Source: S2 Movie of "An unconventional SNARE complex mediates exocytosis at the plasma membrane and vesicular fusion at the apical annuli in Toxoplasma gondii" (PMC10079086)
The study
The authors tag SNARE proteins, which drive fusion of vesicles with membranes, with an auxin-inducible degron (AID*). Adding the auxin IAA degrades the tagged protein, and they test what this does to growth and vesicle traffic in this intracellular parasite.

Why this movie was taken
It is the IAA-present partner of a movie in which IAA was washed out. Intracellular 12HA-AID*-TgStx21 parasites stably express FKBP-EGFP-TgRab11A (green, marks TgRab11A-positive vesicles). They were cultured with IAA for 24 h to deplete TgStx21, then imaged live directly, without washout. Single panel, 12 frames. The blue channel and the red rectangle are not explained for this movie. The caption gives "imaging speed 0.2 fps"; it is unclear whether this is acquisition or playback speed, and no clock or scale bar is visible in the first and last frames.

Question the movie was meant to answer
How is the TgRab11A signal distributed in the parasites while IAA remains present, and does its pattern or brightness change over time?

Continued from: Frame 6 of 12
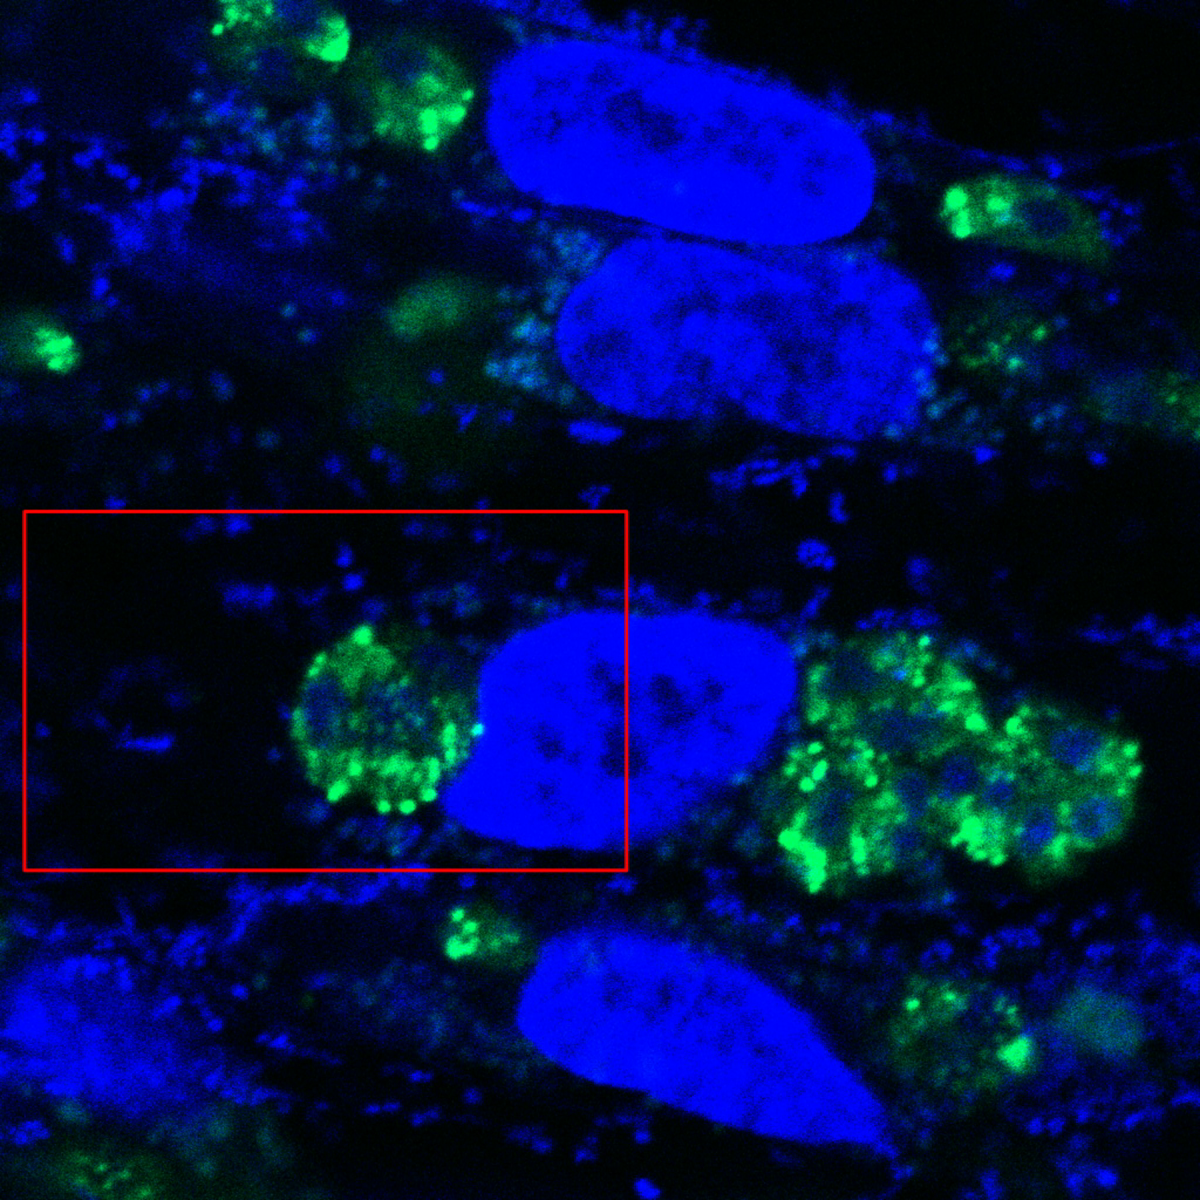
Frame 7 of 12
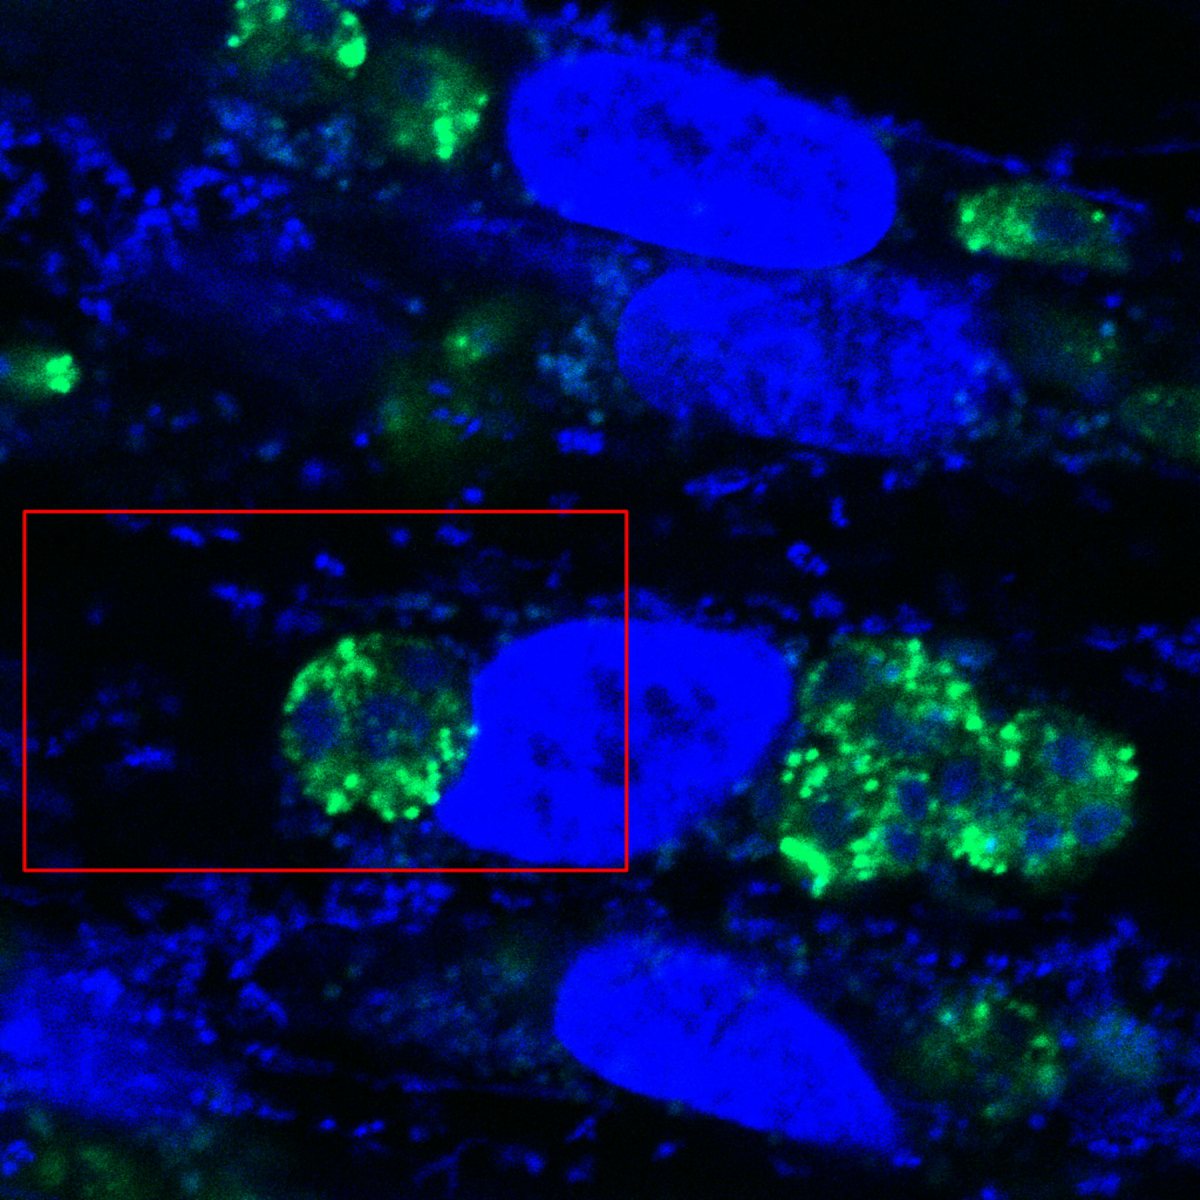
The parasites still retain TgRab11A in peripheral clusters under IAA, with no overall fading or shift into the cytoplasm. In the boxed vacuole, the inward rows that had thickened have thinned again into separate rim puncta, so that thickening was not progressive accumulation. The large neighbouring group keeps its brightest clump at one outer corner, now drawn into a compact short bar, while many smaller clumps nearby look like distinct puncta. Long-lived sites with shuffling around them fit vesicles held before fusion without TgStx21, but vesicle exchange through a stable site is not excluded.

The elongated parasite beside the upper host nuclei now shows smaller spots in its main cluster and one small spot at the opposite end. Most of its marker still sits at the original end, so its polar retention holds even though the cluster changes form.

The middle host nucleus slid further than its neighbours, and its far half turned mottled and indistinct, probably because it tilted and the section now grazes its surface. Focus changes also probably explain why the lower vacuole's large clump and a small parasite beside the lowest host nucleus vanished, which weakens the vesicle-crowding reading of that clump.

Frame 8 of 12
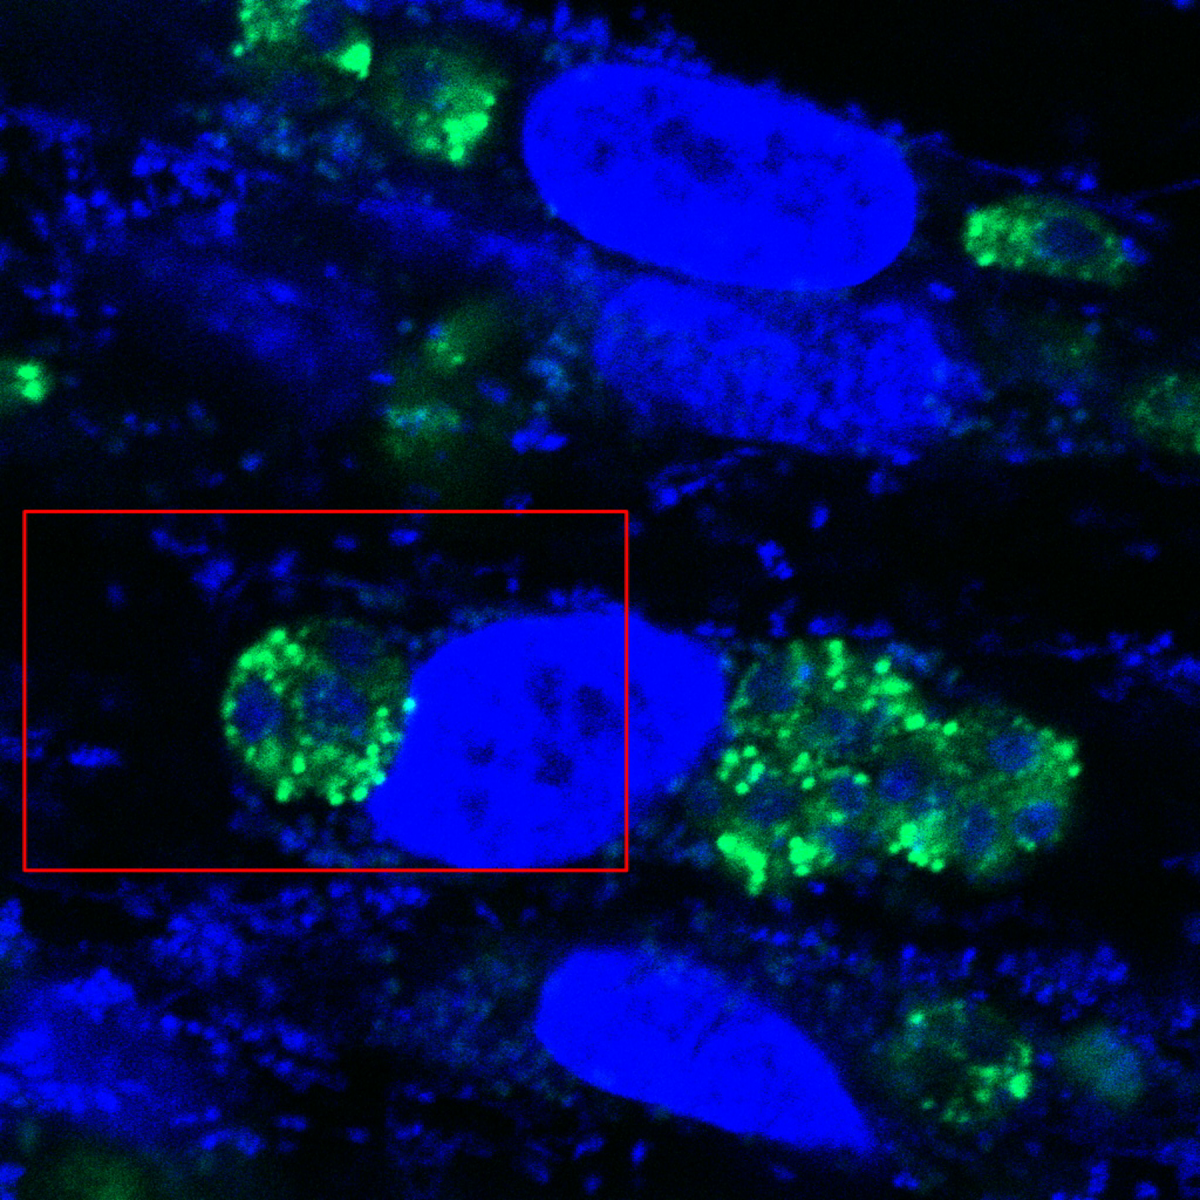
The parasites carry their TgRab11A clusters along as the host cell moves, and the pattern survives largely intact. The boxed vacuole, its host nucleus and the large group on the nucleus's far side all shifted the same way by similar amounts, so they probably share one host cell. In the large group, the corner bar and a small ring of puncta near the host nucleus kept their places, while a second clump beside the bar became more compact. These sites are therefore anchored within the parasites, as expected of vesicles held before fusion without TgStx21, though stable recycling compartments would also persist.

The boxed vacuole has nearly stopped turning, and its arc and cap both remain bright. The elongated parasite keeps a cluster of spots at its original end. The lower vacuole's clump has returned, so its earlier loss was probably focal. The bright spot at the boxed vacuole's contact with the host nucleus shows in both channels and is more likely a host granule than TgRab11A. The mottling now covers the whole middle nucleus, consistent with a section grazing its surface.

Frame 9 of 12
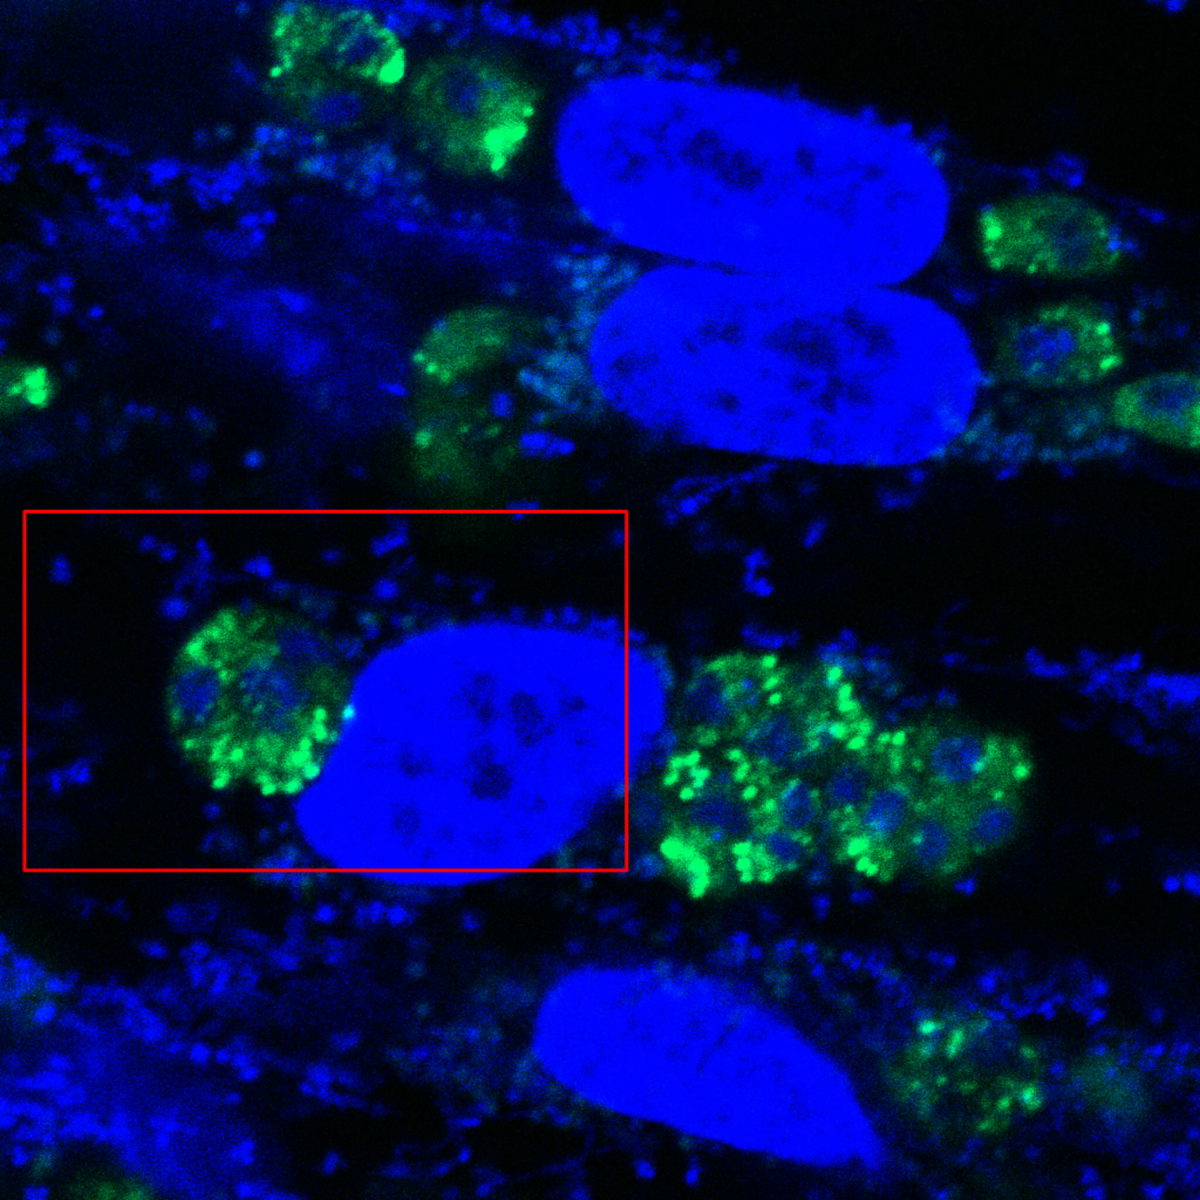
The parasites keep TgRab11A at anchored peripheral sites while their host cells move in opposite directions. The boxed vacuole, its host nucleus and the large group moved together again, and the group's corner bar and small ring of puncta travelled almost unchanged. The two parasites beside the uppermost host nucleus moved the other way with it, each keeping its large clump. Retention therefore recurs across separate host cells, which fits vesicles stalled before fusion without TgStx21, though stable recycling compartments would also persist.

Within the boxed vacuole, puncta on the side away from the host nucleus became more diffuse, while those along the side running toward the nuclear contact crowded together. Local redistribution is possible, but so is a new optical plane: the middle host nucleus lost its mottling and shows dark, probably nucleolar regions again, supporting the earlier grazing-section reading. The newly clear parasite beside it, with rim puncta around a nucleus-like pocket, and the lower vacuole's reduced clump are probably focal too.

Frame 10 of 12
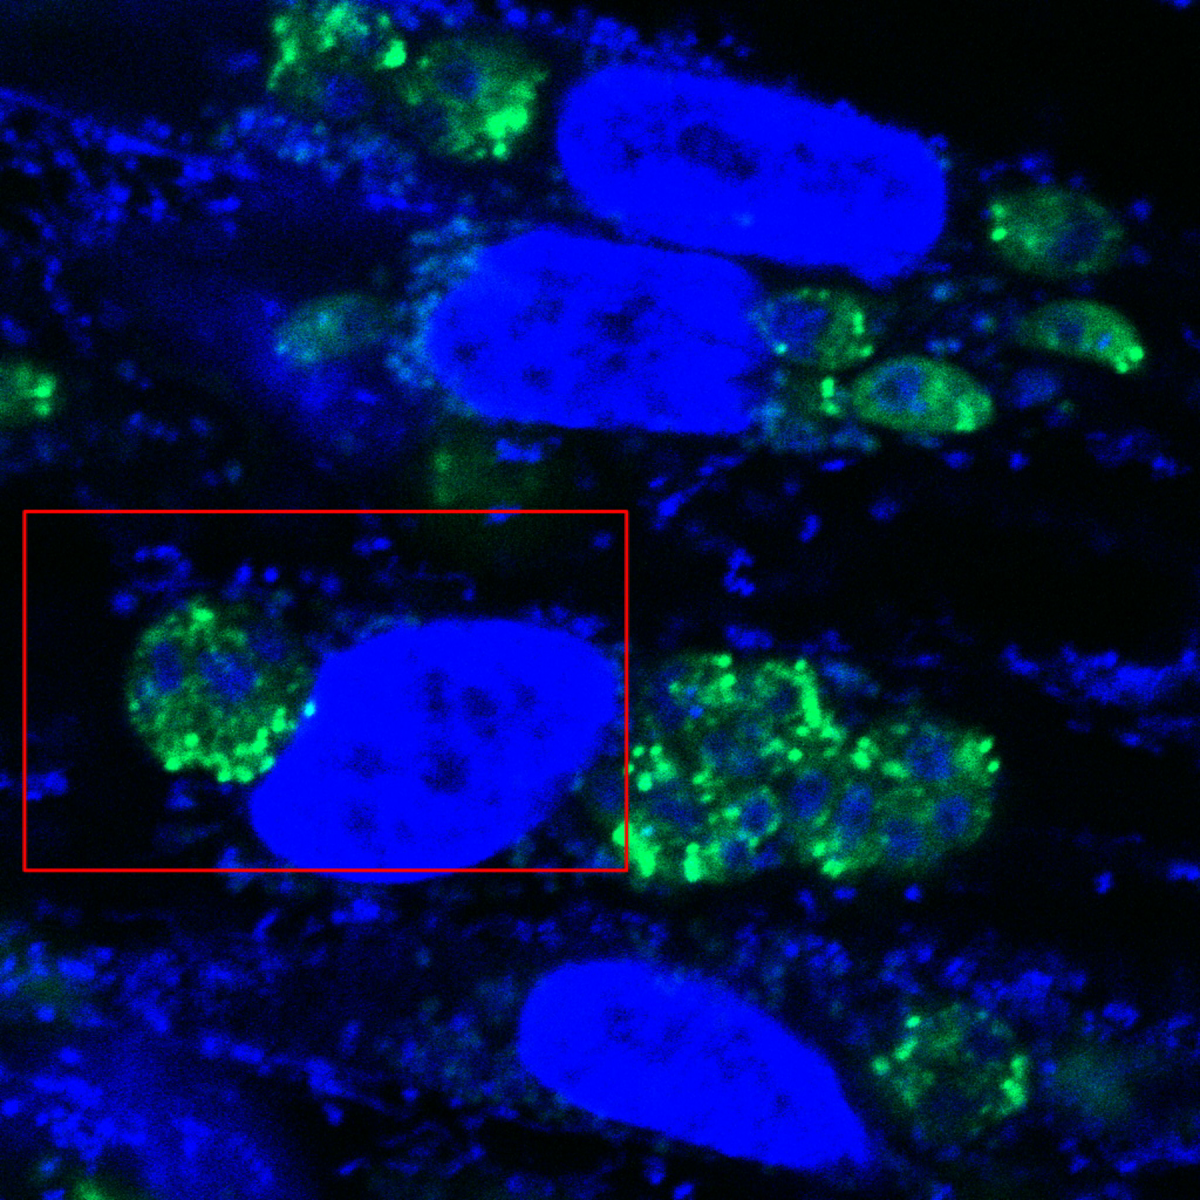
The parasites keep TgRab11A clustered at the rim even while their host cell makes its largest movement so far. The middle host nucleus slid far past its neighbour, and two parasites beyond one end were carried along, each with its rim puncta. The upper host nucleus and its nearby parasite barely moved, so host movement rather than field drift explains the shift. A crescent-shaped parasite brought into view, probably a single tachyzoite, also has puncta concentrated at one end.

In the boxed vacuole, the arc of puncta stays bright up to the nuclear contact, but the cap on the side away from it has dimmed by more than a quarter. That cap may be dispersing or leaving the optical section, so not every site is equally lasting. The large group keeps its corner clump, but its small ring of puncta has loosened and a row near its outer edge looks more continuous. Anchored sites with local shuffling still fit vesicles held before fusion without TgStx21, though stable recycling compartments are not excluded. One uppermost parasite's large clump shrank as more puncta appeared on its rim, possibly through dispersal or refocusing. Overall, the boxed vacuole and large group are only about a tenth dimmer than at the start, a loss small enough for bleaching.

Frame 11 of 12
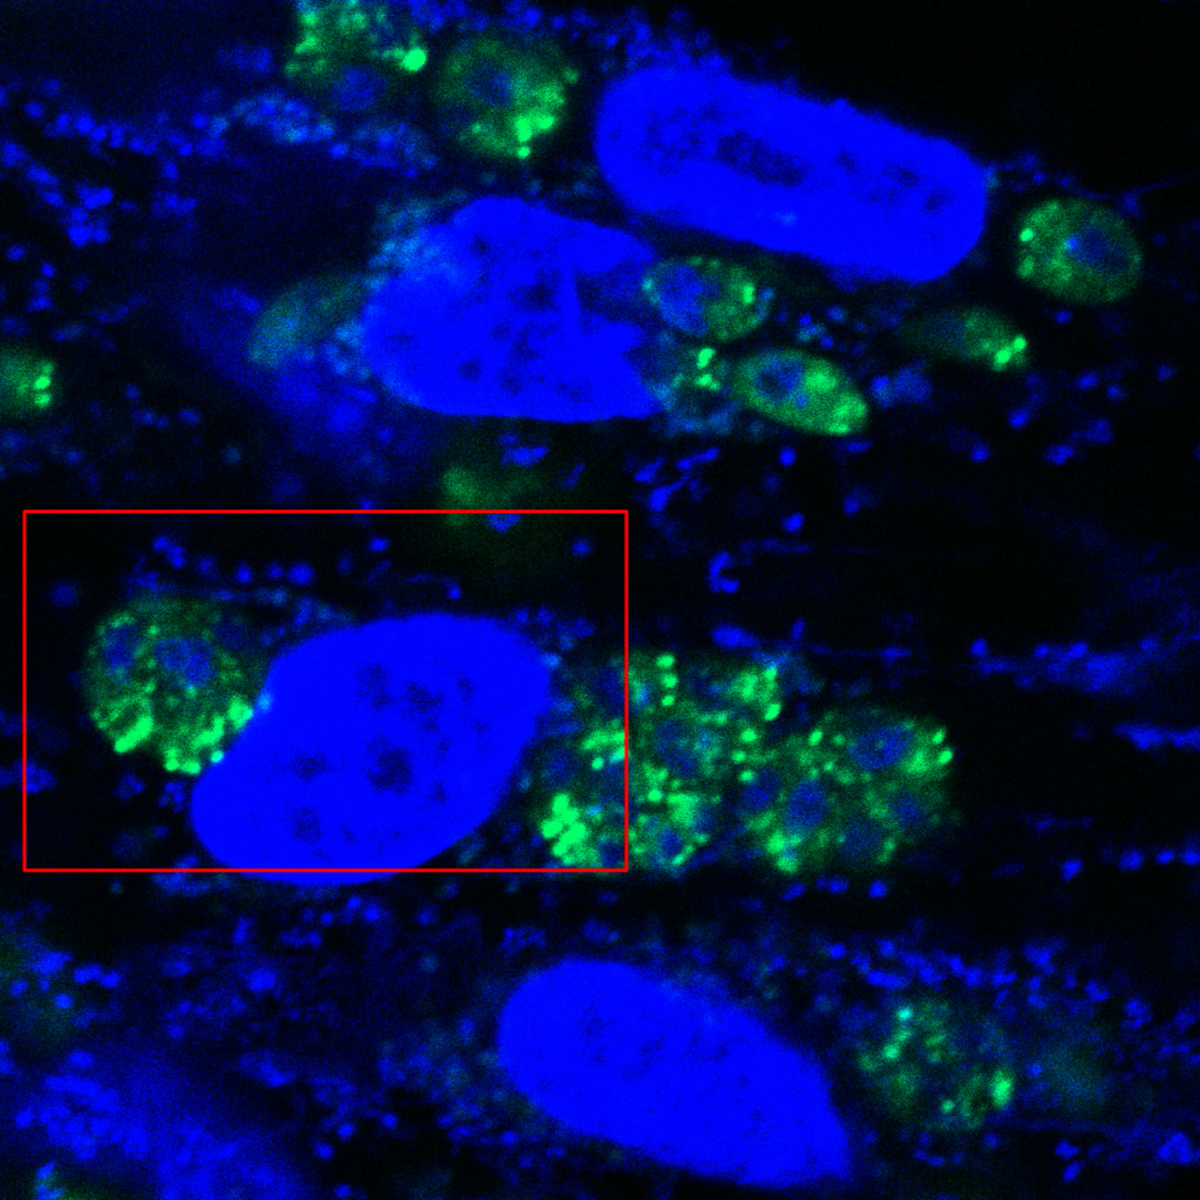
The parasites keep TgRab11A in peripheral clusters as their host cells carry them in opposite directions. The middle host nucleus slid further the same way, and two parasites at its trailing end followed, each keeping its marker pattern, while the uppermost nucleus and its parasites moved the other way. The middle nucleus is now deeply notched where it faces a parasite and a granule cluster. Parasites and organelles probably press into it as the host cell moves, which supports contact as the cause of the earlier dent, although the optical plane may exaggerate the notch. The once elongated parasite beyond the upper nucleus now shows a nearly round profile, probably because it has tipped toward an end-on view, yet it keeps its spots on the same side.

In the boxed vacuole, part of the arc away from the nuclear contact regrouped into short, dense rows, so crowding is no longer mainly beside the contact. The cap has faded further, to under half its strength of three frames ago, while the arc stays bright; local release and loss from the optical section would look alike. The large group keeps its corner clump, now resolved into several spots, while the nearby continuous row broke into separate puncta. The crescent-shaped parasite's body dimmed, probably by defocus, but its end cluster stayed bright. A lasting arc and corner clump still fit vesicles held before fusion without TgStx21, but do not exclude exchange through stable recycling sites.

